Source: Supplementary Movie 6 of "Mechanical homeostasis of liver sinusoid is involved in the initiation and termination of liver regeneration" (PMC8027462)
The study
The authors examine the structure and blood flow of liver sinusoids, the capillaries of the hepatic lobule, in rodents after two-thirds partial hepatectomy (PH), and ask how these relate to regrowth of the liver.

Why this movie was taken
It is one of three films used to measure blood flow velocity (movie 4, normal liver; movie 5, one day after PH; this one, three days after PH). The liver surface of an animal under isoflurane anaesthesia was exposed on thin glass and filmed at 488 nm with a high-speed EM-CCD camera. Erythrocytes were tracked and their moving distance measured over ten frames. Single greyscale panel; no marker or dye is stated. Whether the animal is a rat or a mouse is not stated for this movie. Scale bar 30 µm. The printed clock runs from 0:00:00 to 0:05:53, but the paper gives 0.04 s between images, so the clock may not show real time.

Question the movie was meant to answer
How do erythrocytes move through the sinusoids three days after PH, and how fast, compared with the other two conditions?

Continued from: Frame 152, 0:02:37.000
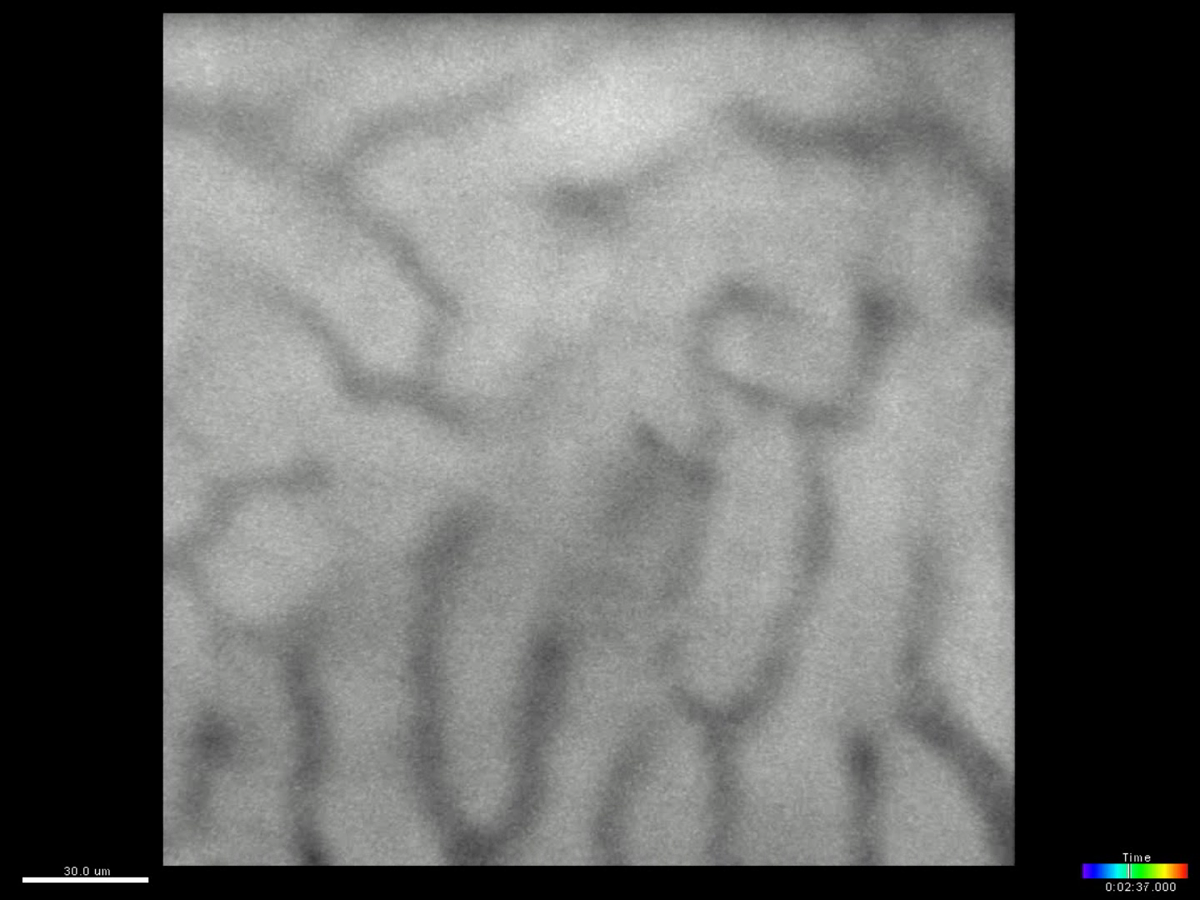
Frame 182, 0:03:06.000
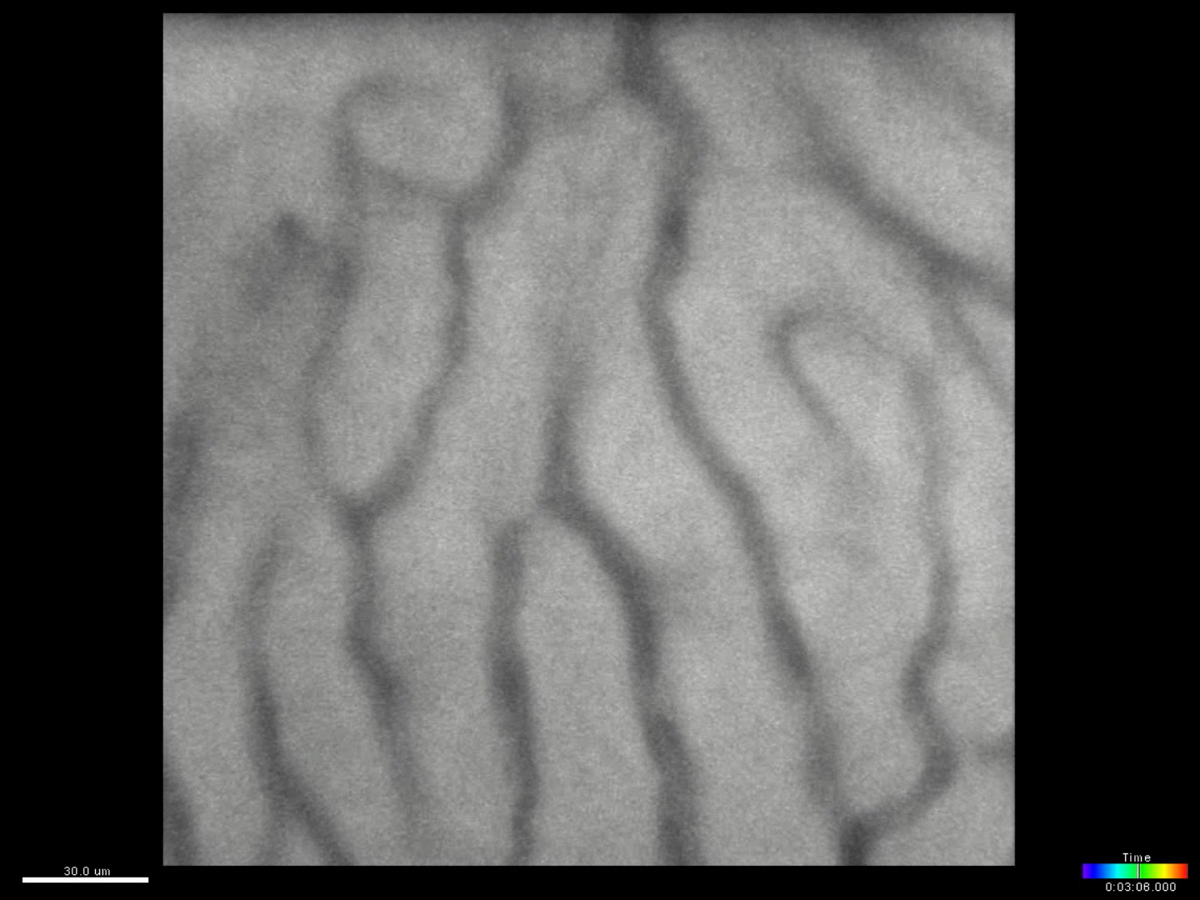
The liver makes the return stroke, carrying its sinusoids back to the bed seen before the last excursion. Hepatocyte plates, ring sinusoid and fork make almost no net movement for about five images as the breath turns, then travel roughly 100 µm together: about 40 µm in the next five images, then progressively less. A brief turn followed by a fast, decelerating return suits passive expiration, strengthening the respiratory reading. The sinusoids sharpen as they slow, and the hairpin and its trunk reappear because they re-enter view, not because vessels remodel.

In the long sinusoid beside the hairpin, dense blood stays at the same bend, next to a narrower stretch. Blood here comes from the Y-shaped junction, so the dense segment lies just downstream of the narrowing, and local lumen shape probably governs its darkness. By contrast, the dark patch beside the fork weakens while that region comes into better focus, favouring changing erythrocyte content over a purely fixed lumen feature. In the limb that feeds the fork, the waist again lies between the dense column and the fork, supporting the local narrowing.

Tissue motion dominates most of this interval, so it adds no new flow speed.

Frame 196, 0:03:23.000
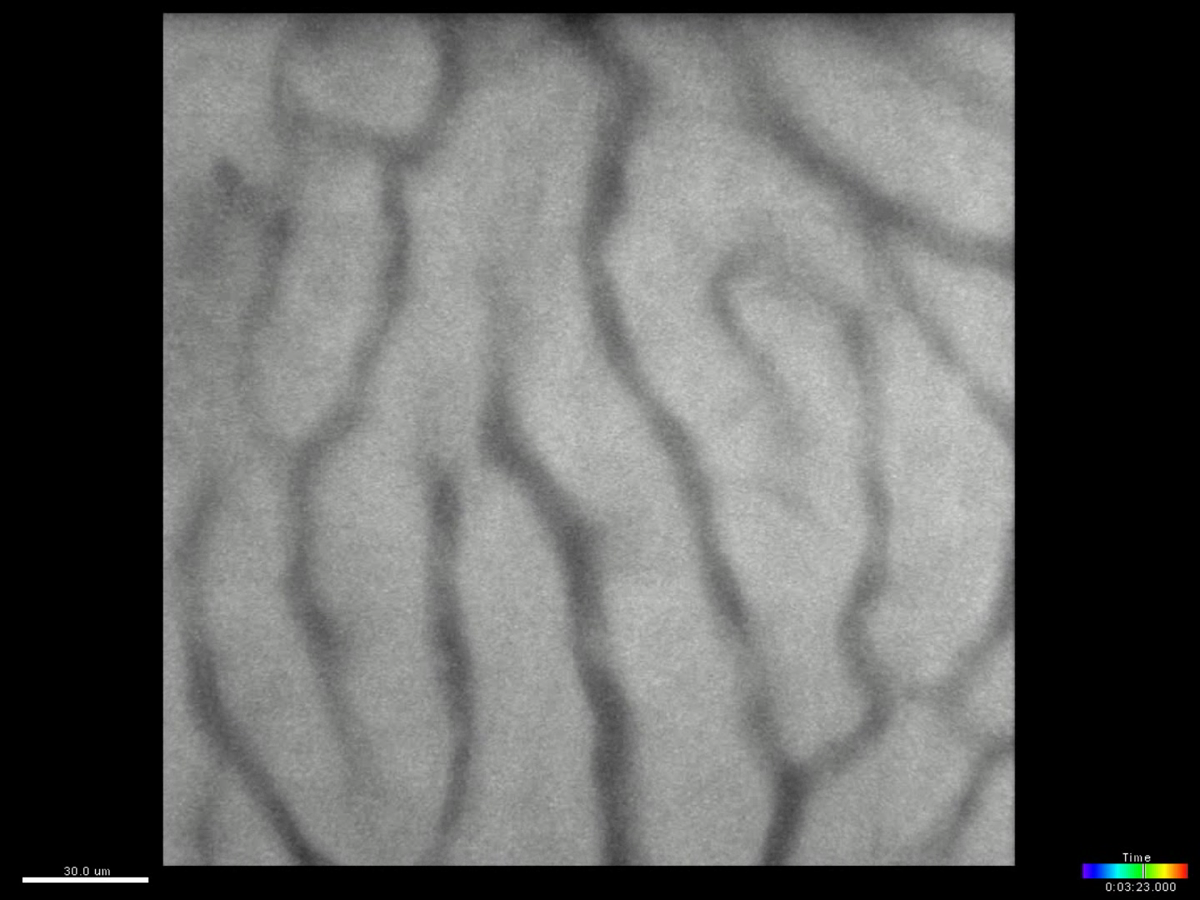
Red cells keep passing through the narrowed limb of the central fork, now while the liver is nearly quiet. The waist pales, fills, pales almost completely and fills again, with changes over only two or three images (about 0.1 s at 0.04 s each), as pale gaps run from the far limb toward the fork at about 0.3 mm/s. The next sinusoid stays visible and the dense column upstream of the waist persists, so defocus is a poor explanation. Both waist and column keep their place in the tissue, strengthening the idea of a fixed narrowing where erythrocyte clusters alternate with plasma gaps.

The stem, which drains the fork, also fades by the end, probably as these gaps reach it. The short link from the fork to its other limb empties as well and stays pale. Blood arriving at the fork therefore leaves by the stem while the link carries few red cells; an out-of-focus dip could contribute, so I would not call this stopped flow.

Hepatocyte plates and branch points drift together about 19 µm, far slower than in the return stroke, as expected late in expiration, bringing more interconnected sinusoids beyond the hairpin trunk into view.

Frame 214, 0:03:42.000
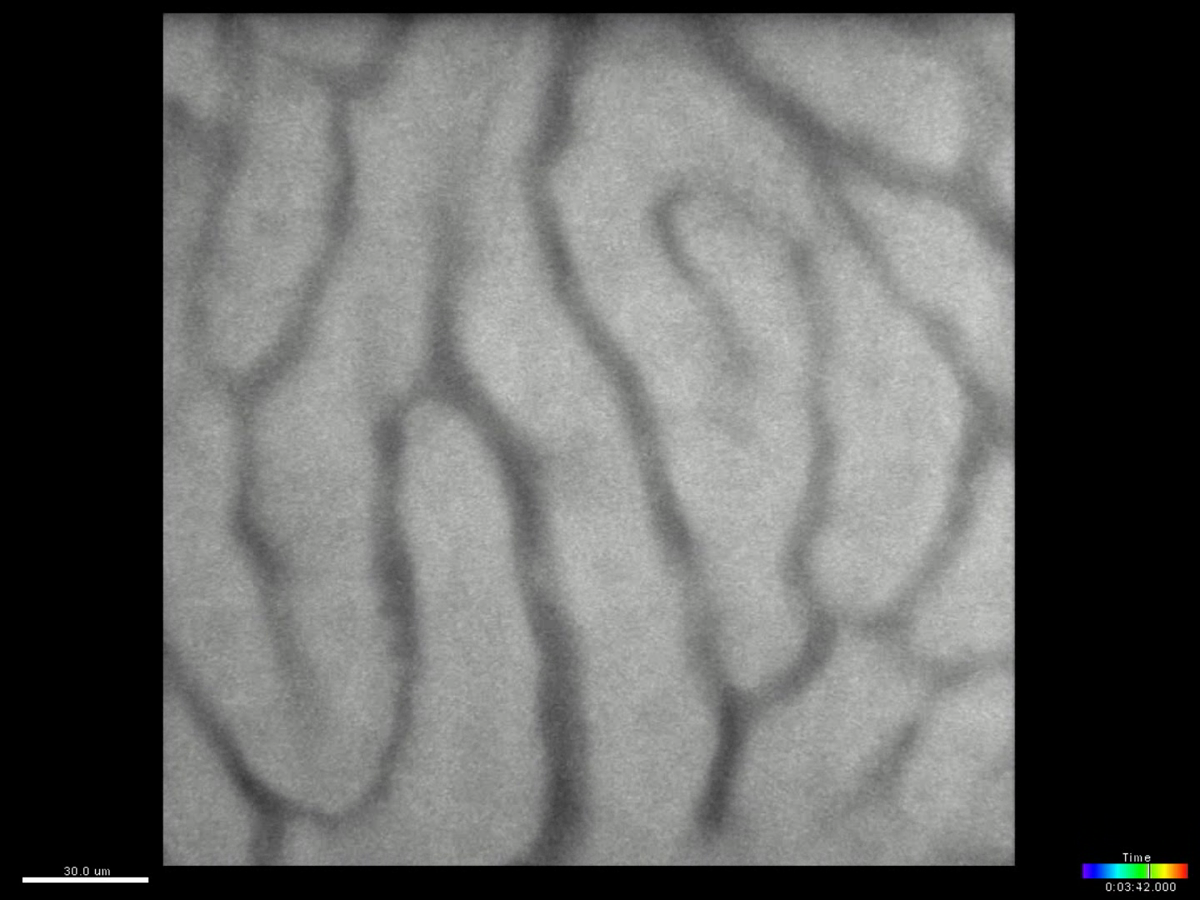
Red cells refill the short link between the central fork and its other limb, so that branch had not closed. The stem above the fork darkens first, while the link stays pale; red cells then creep from the fork along the link over about six images (about 0.24 s at 0.04 s each), roughly 0.05 mm/s, several times slower than the limb that feeds the fork. This staggered return weakens the out-of-focus dip I suggested for both. The fork is thus a dividing point, with a fast stem and a slow side link. In artificial capillary networks red cells favour the faster daughter branch and the slower one can receive almost none (PMC5114676), which would explain the gap, though a local tilt remains possible.

The narrowed limb stays open, its waist varying in darkness next to the persistent column. In the long sinusoid beside it, a dark-to-pale step evens out and then returns at the same tissue position, suggesting varying erythrocyte content at a fixed change in lumen shape.

The liver drifts about 20 µm as one block, showing the other limb curving around its hepatocyte plate. That limb is fed from the curve and carries blood toward the link, so both streams meet at the limb's head and probably leave by a vessel below focus.

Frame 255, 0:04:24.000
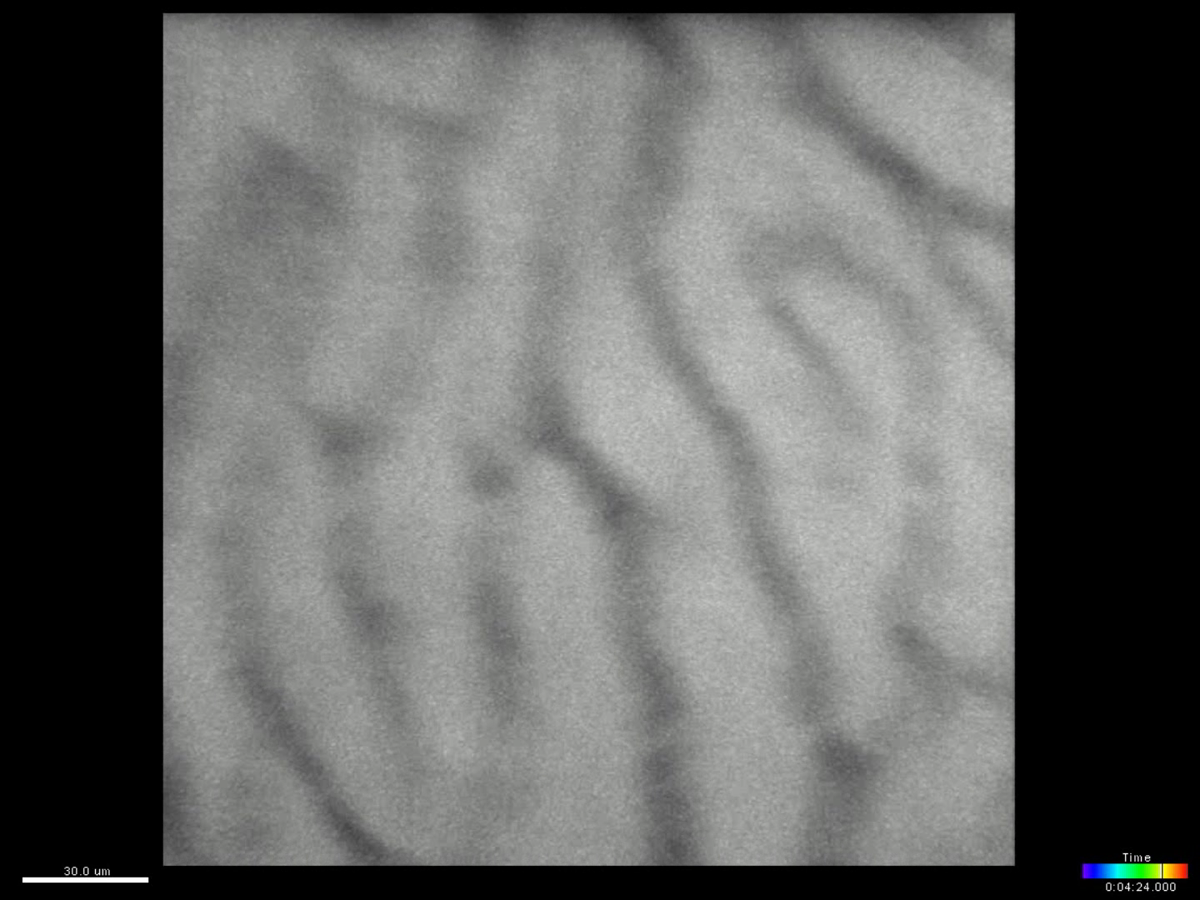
The quiet phase shows red-cell gaps crossing the long sinusoid before the liver starts a third large excursion. One pale gap leaves the Y-shaped junction and travels about 150 µm in 15 images, a steady 10 µm per image or 0.25 mm/s at 0.04 s each. The cross-link, supplied by the same trunk, pales and refills as its own gaps pass at about 0.2 mm/s, while the trunk stays dense. Red-cell content thus varies branch by branch even where one vessel feeds both.

The link beside the central fork loses red cells again, while a dense cluster remains at the head of the limb it reaches, then partly refills. This repeat, with walls still sharp, favours uneven sharing of erythrocytes at the fork over tilt.

Hepatocyte plates and sinusoids first drift about 11 µm as one block, then move roughly 35 µm and blur within the last seven images; this final fading is probably defocus, not stopped flow. The spacing makes breathing the firm favourite: successive onsets are roughly 110 images apart, about 4.4 s. Some 14 breaths a minute is slow for a rodent, so either anaesthesia is deep or the real image interval is shorter, which would raise any calculated flow speed.

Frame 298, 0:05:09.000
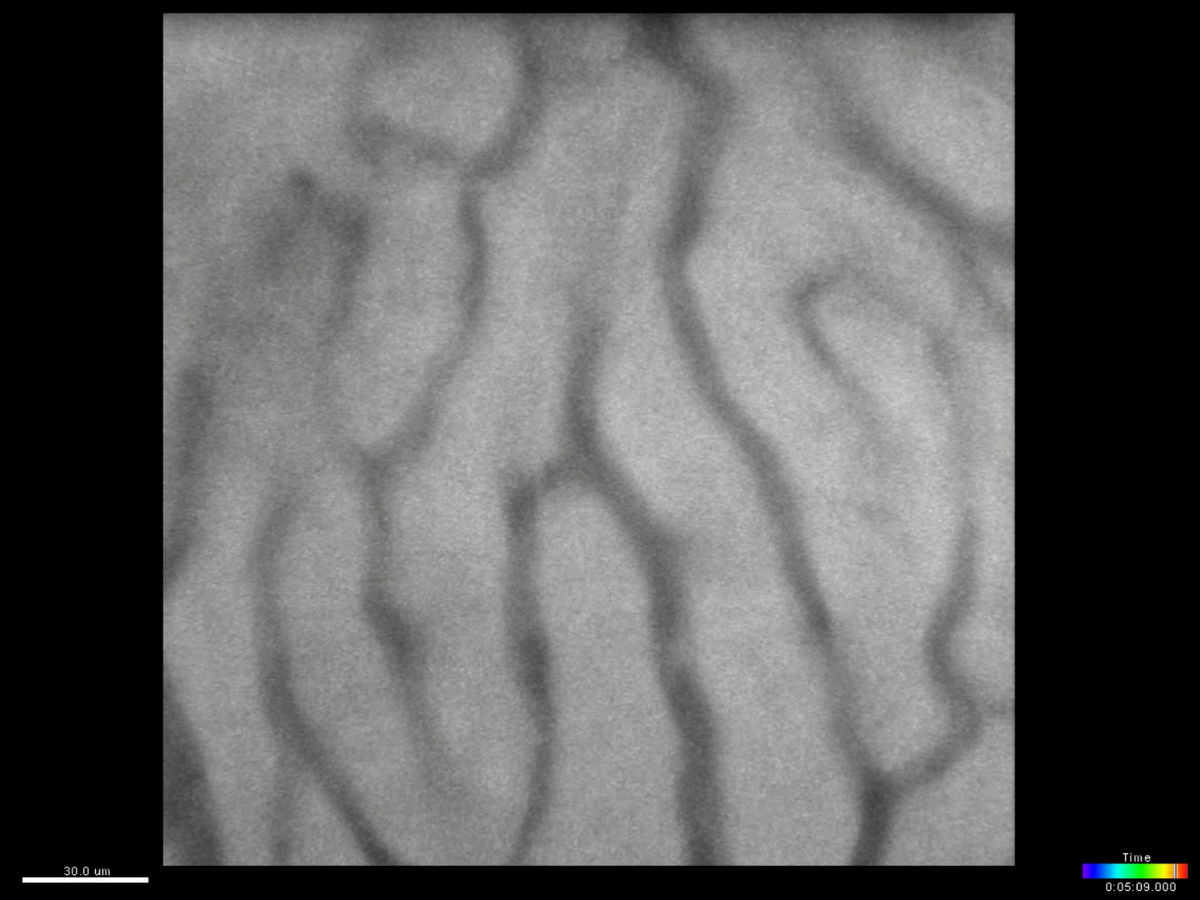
The liver completes the breath that was under way, and its sinusoids come back filled, so the previous fading was defocus rather than stopped flow. Eight images later (about 0.3 s at 0.04 s each) the tissue is sharp and displaced; hepatocyte plates and branch points then return together by about 42 µm, mostly early and then by only a few micrometres. This decelerating settling again suits passive expiration.

With the liver quiet again, flow is as before: toward the fork in the narrowed limb at about 0.3 mm/s, and away from the Y-shaped junction at about 0.2 mm/s in both of its branches. The link between the central fork and its other limb fills, empties and refills while neighbouring walls stay sharp, strengthening intermittent erythrocyte delivery there. Its pale stretches drift from the fork toward the other limb. As that limb's head pales, a dense patch darkens about 34 µm farther along, but blood in this limb runs toward the fork, so this is not one cluster travelling outward.

In the narrowed limb, the waist, nearly continuous early on, pales and persists at one tissue position next to the dense column, supporting a fixed narrowing.

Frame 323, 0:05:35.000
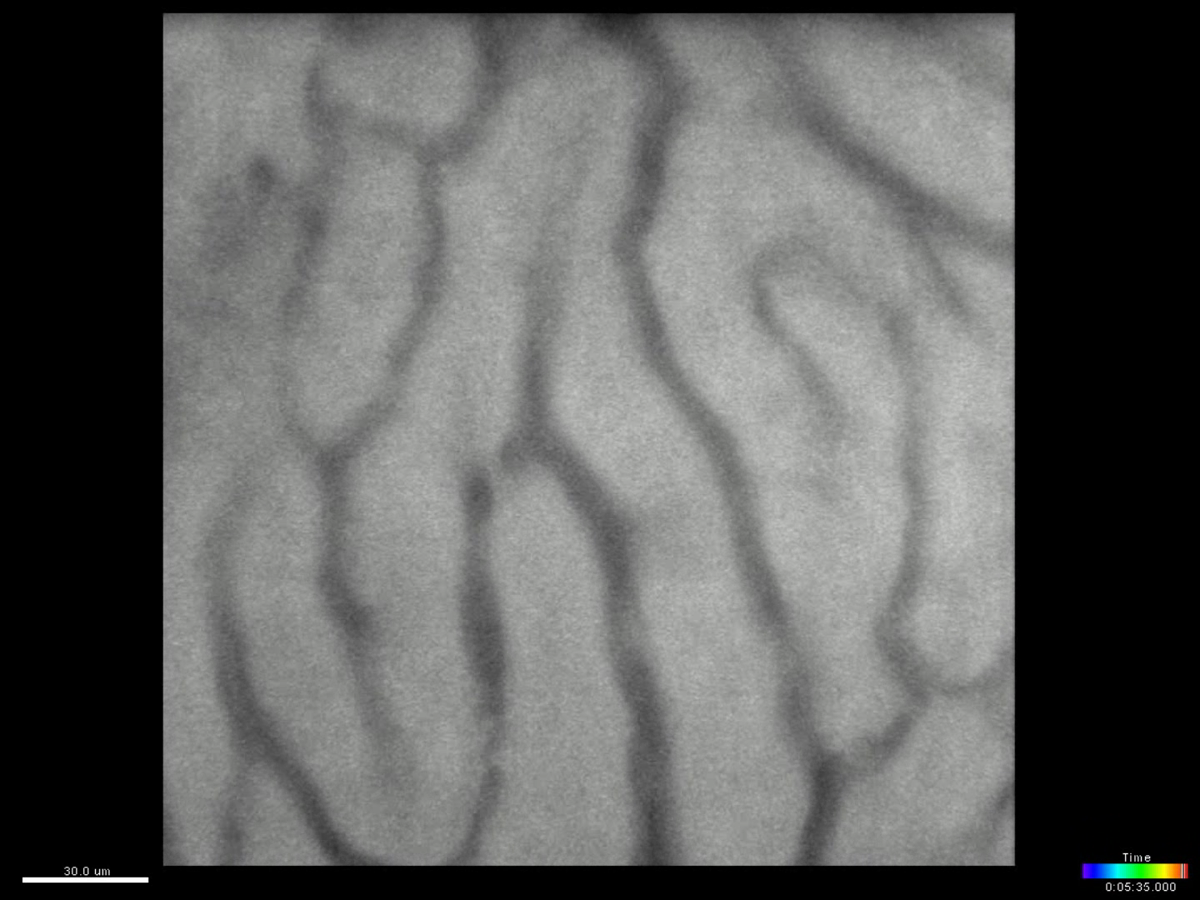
Red cells continue to enter the link from the fork in bursts, and the liver is now quiet enough to exclude motion as the cause. Hepatocyte plates and branch points drift only about 11 µm together in 26 images (about 1 s at 0.04 s each), with walls sharp. The link thins, then red cells extend from the fork until it is continuous, and it breaks again, leaving a short stub of red cells at the fork and a dense cap at the head of the other limb.

A second gap appears farther along that limb, beyond its dense patch, and moves slowly toward the fork at about 3–4 µm per image, under 0.1 mm/s, while the neighbouring limb stays continuous and runs about three times faster. Plasma gaps between erythrocyte clusters fit this best; a passing leukocyte is possible. Such contrast between limbs on either side of one hepatocyte plate shows that flow is not shared evenly.

The narrowed limb still pales at its waist before the column, but less than before. The cross-link from the Y-shaped junction pales while the trunk stays dense, so delivery again varies by branch. The far side of the ring sinusoid's neighbouring loop becomes more continuous, from refilling or better focus.

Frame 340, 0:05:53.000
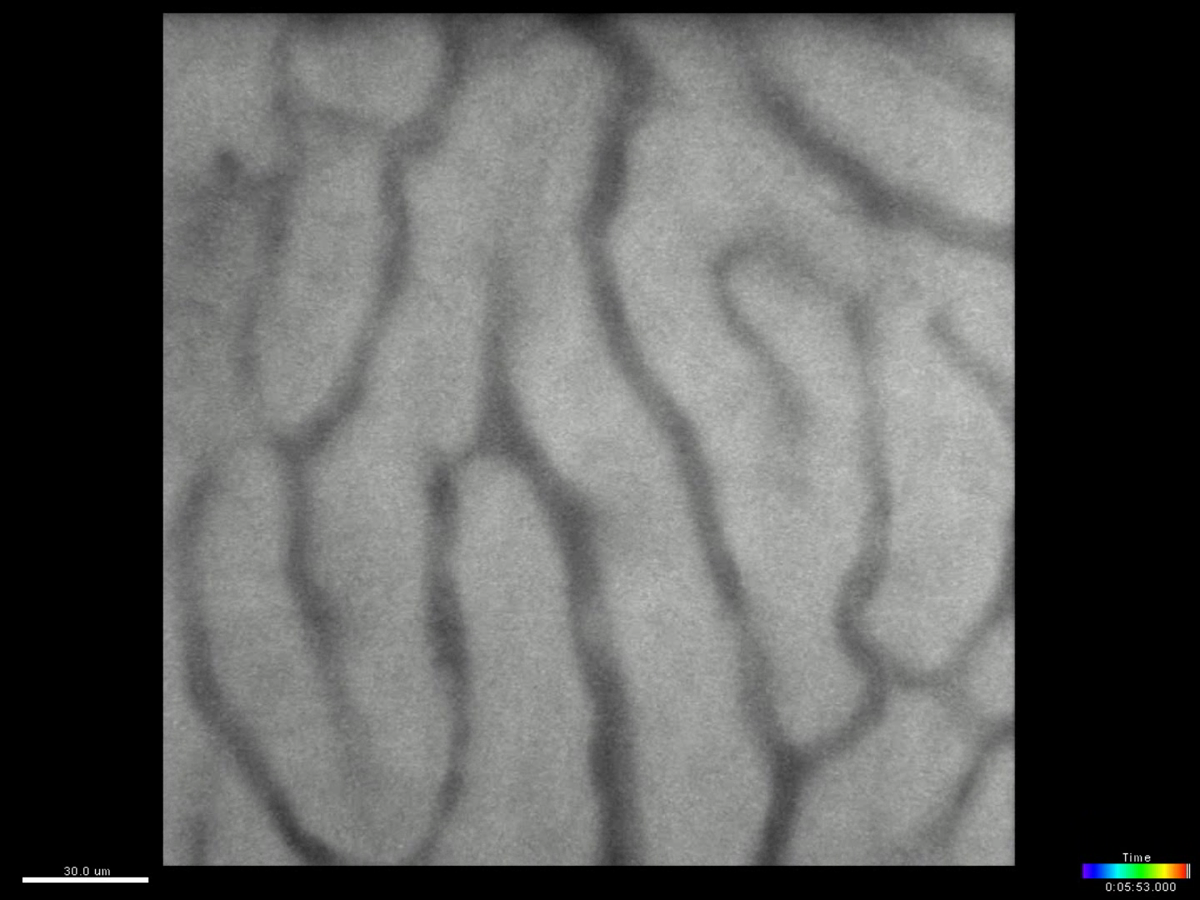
Red-cell flow halts in one branch while the rest of the network stays perfused. The branch beyond the hairpin, which drains into the wide sinusoid at about 0.12 mm/s (0.04 s per image), had carried a pale gap toward that junction. Now the red cells ahead of the gap clear into the wide sinusoid, but the column behind advances some 9 µm, slows and stops with a blunt end about 25 µm short of the junction. It creeps only about 2 µm more in the last 12 images (about 0.5 s), while the wide sinusoid stays dark and the stalled column stays sharp, so defocus is a poor explanation. A leukocyte lodged in the pale stretch could do this, as leukocyte adhesion does in brain capillaries (PMC8962364); a passing balance of pressures is the alternative.

Elsewhere flow continues. In the fork's other limb, the gap beyond the dense patch moves through it toward the fork, at about 0.07 and then 0.14 mm/s, and the link regains a thin column within a few images. The cross-link darkens along its length beside a still-dense trunk. The narrowed limb's waist fills briefly, then pales at the same tissue position.

The liver drifts only about 9 µm, so motion explains little. This movie alone cannot show how flow compares with normal liver or day one.

